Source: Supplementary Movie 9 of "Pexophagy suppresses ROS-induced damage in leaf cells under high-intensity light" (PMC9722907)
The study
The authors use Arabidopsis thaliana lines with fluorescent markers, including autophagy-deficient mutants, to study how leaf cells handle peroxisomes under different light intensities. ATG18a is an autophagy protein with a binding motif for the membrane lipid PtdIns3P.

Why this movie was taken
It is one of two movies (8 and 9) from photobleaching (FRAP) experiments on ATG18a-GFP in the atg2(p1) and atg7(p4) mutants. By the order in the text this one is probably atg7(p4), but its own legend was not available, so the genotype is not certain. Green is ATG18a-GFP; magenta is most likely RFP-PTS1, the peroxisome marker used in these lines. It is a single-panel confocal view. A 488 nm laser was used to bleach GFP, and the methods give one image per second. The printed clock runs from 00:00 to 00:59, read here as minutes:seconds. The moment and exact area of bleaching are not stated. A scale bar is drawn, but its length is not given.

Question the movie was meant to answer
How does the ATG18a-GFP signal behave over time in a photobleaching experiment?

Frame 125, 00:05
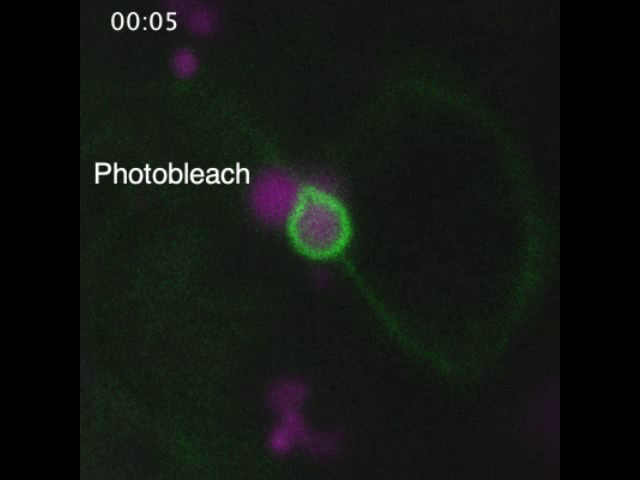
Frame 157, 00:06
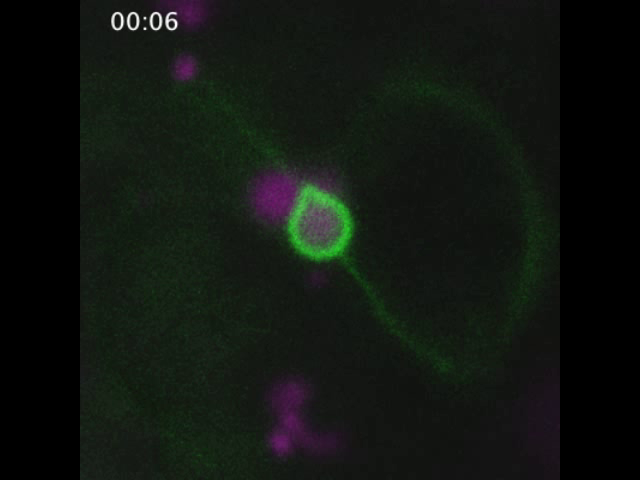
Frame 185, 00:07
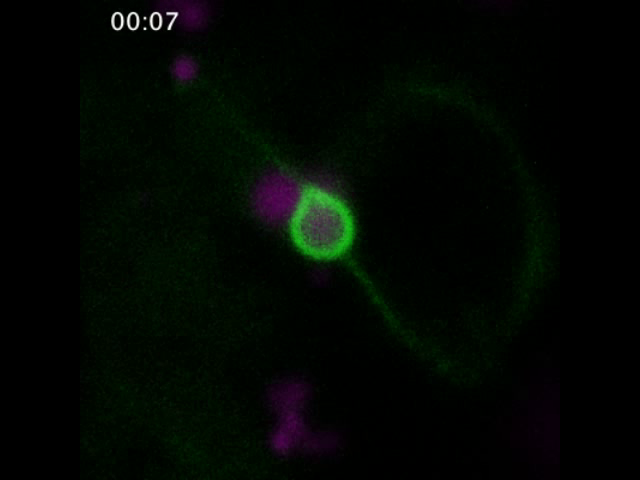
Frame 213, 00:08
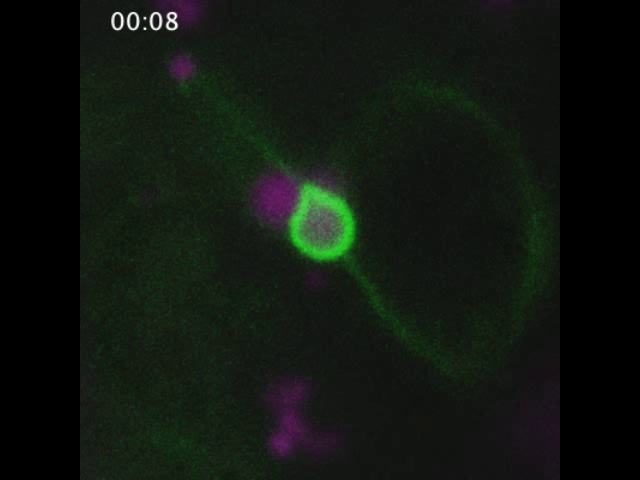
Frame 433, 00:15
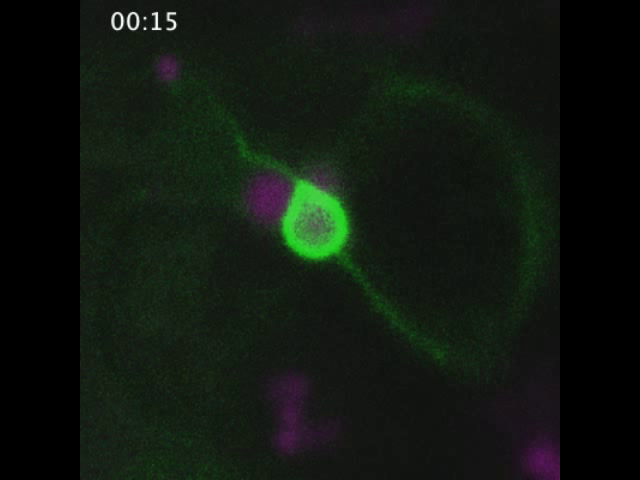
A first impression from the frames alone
ATG18a-GFP returns to a complete coat on all sides within seconds and keeps rising after the cytosolic signal levels off. Seen: a thin continuous GFP ring at 00:05 brightens over its whole circumference from 00:06. No edge leads and no gap fills from one side. The rim is near saturation by about 00:12-00:15, while the strands level off early, as recorded in the earlier notes. Known: ATG18a binds PtdIns3P. GFP dark-state recovery should raise coat and cytosol by a similar factor. Inference: at least part of the coat turns over by exchange with free protein, even though the coat looks like a finished shell. If the line is atg7, turnover would not need ATG8 lipidation. The marked peroxisome would then be a site of continual re-binding rather than a frozen intermediate.

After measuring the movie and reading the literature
Bleached autophagy coat on peroxisome refills evenly
In the one cell filmed, the green autophagy-protein coat of a bleached plant peroxisome brightens on all sides for about half a minute while the nearby cytoplasm stops sooner, so fresh protein probably binds, but the movie cannot tell exchange from growth of the coat, and the authors already plotted the recovery.

What could not be tested comes first. There is no fixed-cell control, no half-coat bleach, no unclipped or unbleached baseline for this coat, and no wild-type FRAP. The case is one coat in one atg7(p4) cell.

A peroxisome wears a full ring of ATG18a-GFP; it is bleached and watched for a minute. The first reader saw the coat rise on all sides after the cytosol levelled off and inferred constant exchange.

The rise is real. The ring is never lost: all 12 sectors are present, though dim, in the first post-bleach image, and they brighten together without a lead where strands attach. Because the rim soon clips, I followed core, unsaturated rim and halo. They agree up to about 00:17, near 2.1-2.2-fold, which argues against focus drift; later only the core keeps rising, to 2.9. RFP bleached at the same moment never recovers.

The comparison with cytosol holds later than claimed. By indices 17-20 the coat has outrun cytosol at 4 of 4 sites. At 8-10, measured from the second post-bleach image, only 2 of 4 are clear, and the upper-left strand keeps close to the coat until about index 15. The first 3-5 s are therefore also what pool refilling or GFP dark-state reversal would give, the latter a known artefact. Late ratios are inflated because strands fade. In the unsaturated atg2 movie, dim pixels in the same bleached circle rise 1.9-fold while the coat rises 4-fold, favouring fresh binding; but cytosol outside also regains its starting level by about 20 s.

Fresh binding is thus likely (0.8). Exchange is not established. Supplementary Figure 10c shows an unbleached atg7 coat building from almost nothing in about 45 s, so net addition is fast enough to contribute. That growth starts on one side, unlike the even rise here, which leans towards exchange without settling it. PtdIns3P as the site of turnover and independence from lipidation are inferred, and even recovery of a wholly bleached ring says little by itself.

The paper has the main result. Its text reports more than half recovery in 60 s; Supplementary Figure 12 shows this very cell as trace 1, and 5 of 5 traces pass 50%. New here are the cytosol comparison and the sector measurement. One caution: trace 1 steps from about 75% to 119% at 37-40 s, and no such step is in the movie. A moved measuring circle would explain it; the paper's claim survives.

Overall: an ordinary, reported recovery with a modest added control.

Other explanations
1. Net addition of ATG18a to the coat, not exchange. For: Supp. Fig. 10c, an unbleached atg7 coat builds up in about 45 s; pre-bleach level here is clipped. Against: growth there starts on one side, while this ring was already complete and brightens all round; 4 of 5 of the authors' traces level at or below 100%, and the fifth has a suspect step. Likelihood as the main cause: 0.3.
2. GFP dark-state reversal. For: seconds time scale and a known false fast FRAP component (PMC4169462); near-equal early factors. Against: coat passes every cytosol site later; dose-matched dim pixels in Movie 8 lag the coat. Main cause of the first 3-5 s: 0.4; of the whole rise: 0.08.
3. Focus or shape change. Against: common factor to index 16, no shrinkage in area. For: after about 00:20 core and halo part and core red falls. Likelihood as main cause: 0.08.
4. Display gain change. Against: lower-left green haze unchanged across bleaching (30 to 30-31), new RFP peroxisomes still saturate. Likelihood: 0.03.
5. Lateral spread from an unbleached part of the coat. All 12 sectors were dim and rose together; but with the whole coat bleached this says little about mechanism.

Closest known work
Nearest: PMC9722907, the source (opened): same cell and same coat recovery plotted; reads it as accumulation. Left as new: the comparison with cytosol, the even sector recovery, and the note on the step in trace 1.
PMC4169462 (opened): GFP photoswitching mimics fast recovery within seconds; other system; bears on the first 3-5 s.
PMC5656675 (passages opened): Atg18 binds liposomes reversibly with measured rates and oligomerises on membrane; in vitro only.
PMC7337497 (passages opened): lipidated LC3B on GUVs does not recover after bleaching; a contrast, not a PROPPIN.
PMC10148235 (passages opened): yeast phagophores; no Atg18 FRAP in the passages found.
PMC3543385 (opened for FRAP/photobleach/recovery: no match).
Search only, not opened: PMC4104028, PMC10700546. My searches cover only openly licensed titles and abstracts, so WIPI FRAP work elsewhere may exist.

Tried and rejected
Fixed circle: falls after about 26 s only because the coat leaves it. Rim maximum: clipped, replaced by core, unsaturated ring pixels and outer halo. Ring factor after about 00:35: too few unsaturated pixels. Display gain change: rejected. Upper-left strand: first left out because it moves, now included as a fourth site; it weakens the early separation. Index-4 baseline of that strand is noisy (ratio intervals up to about 2), so the index-5 baseline is given too. Movie 8 cytosol outside the circle as a dark-state control: rejected, not given the same dose; dim pixels inside the circle used instead. Double exponential on the core: not relied on.

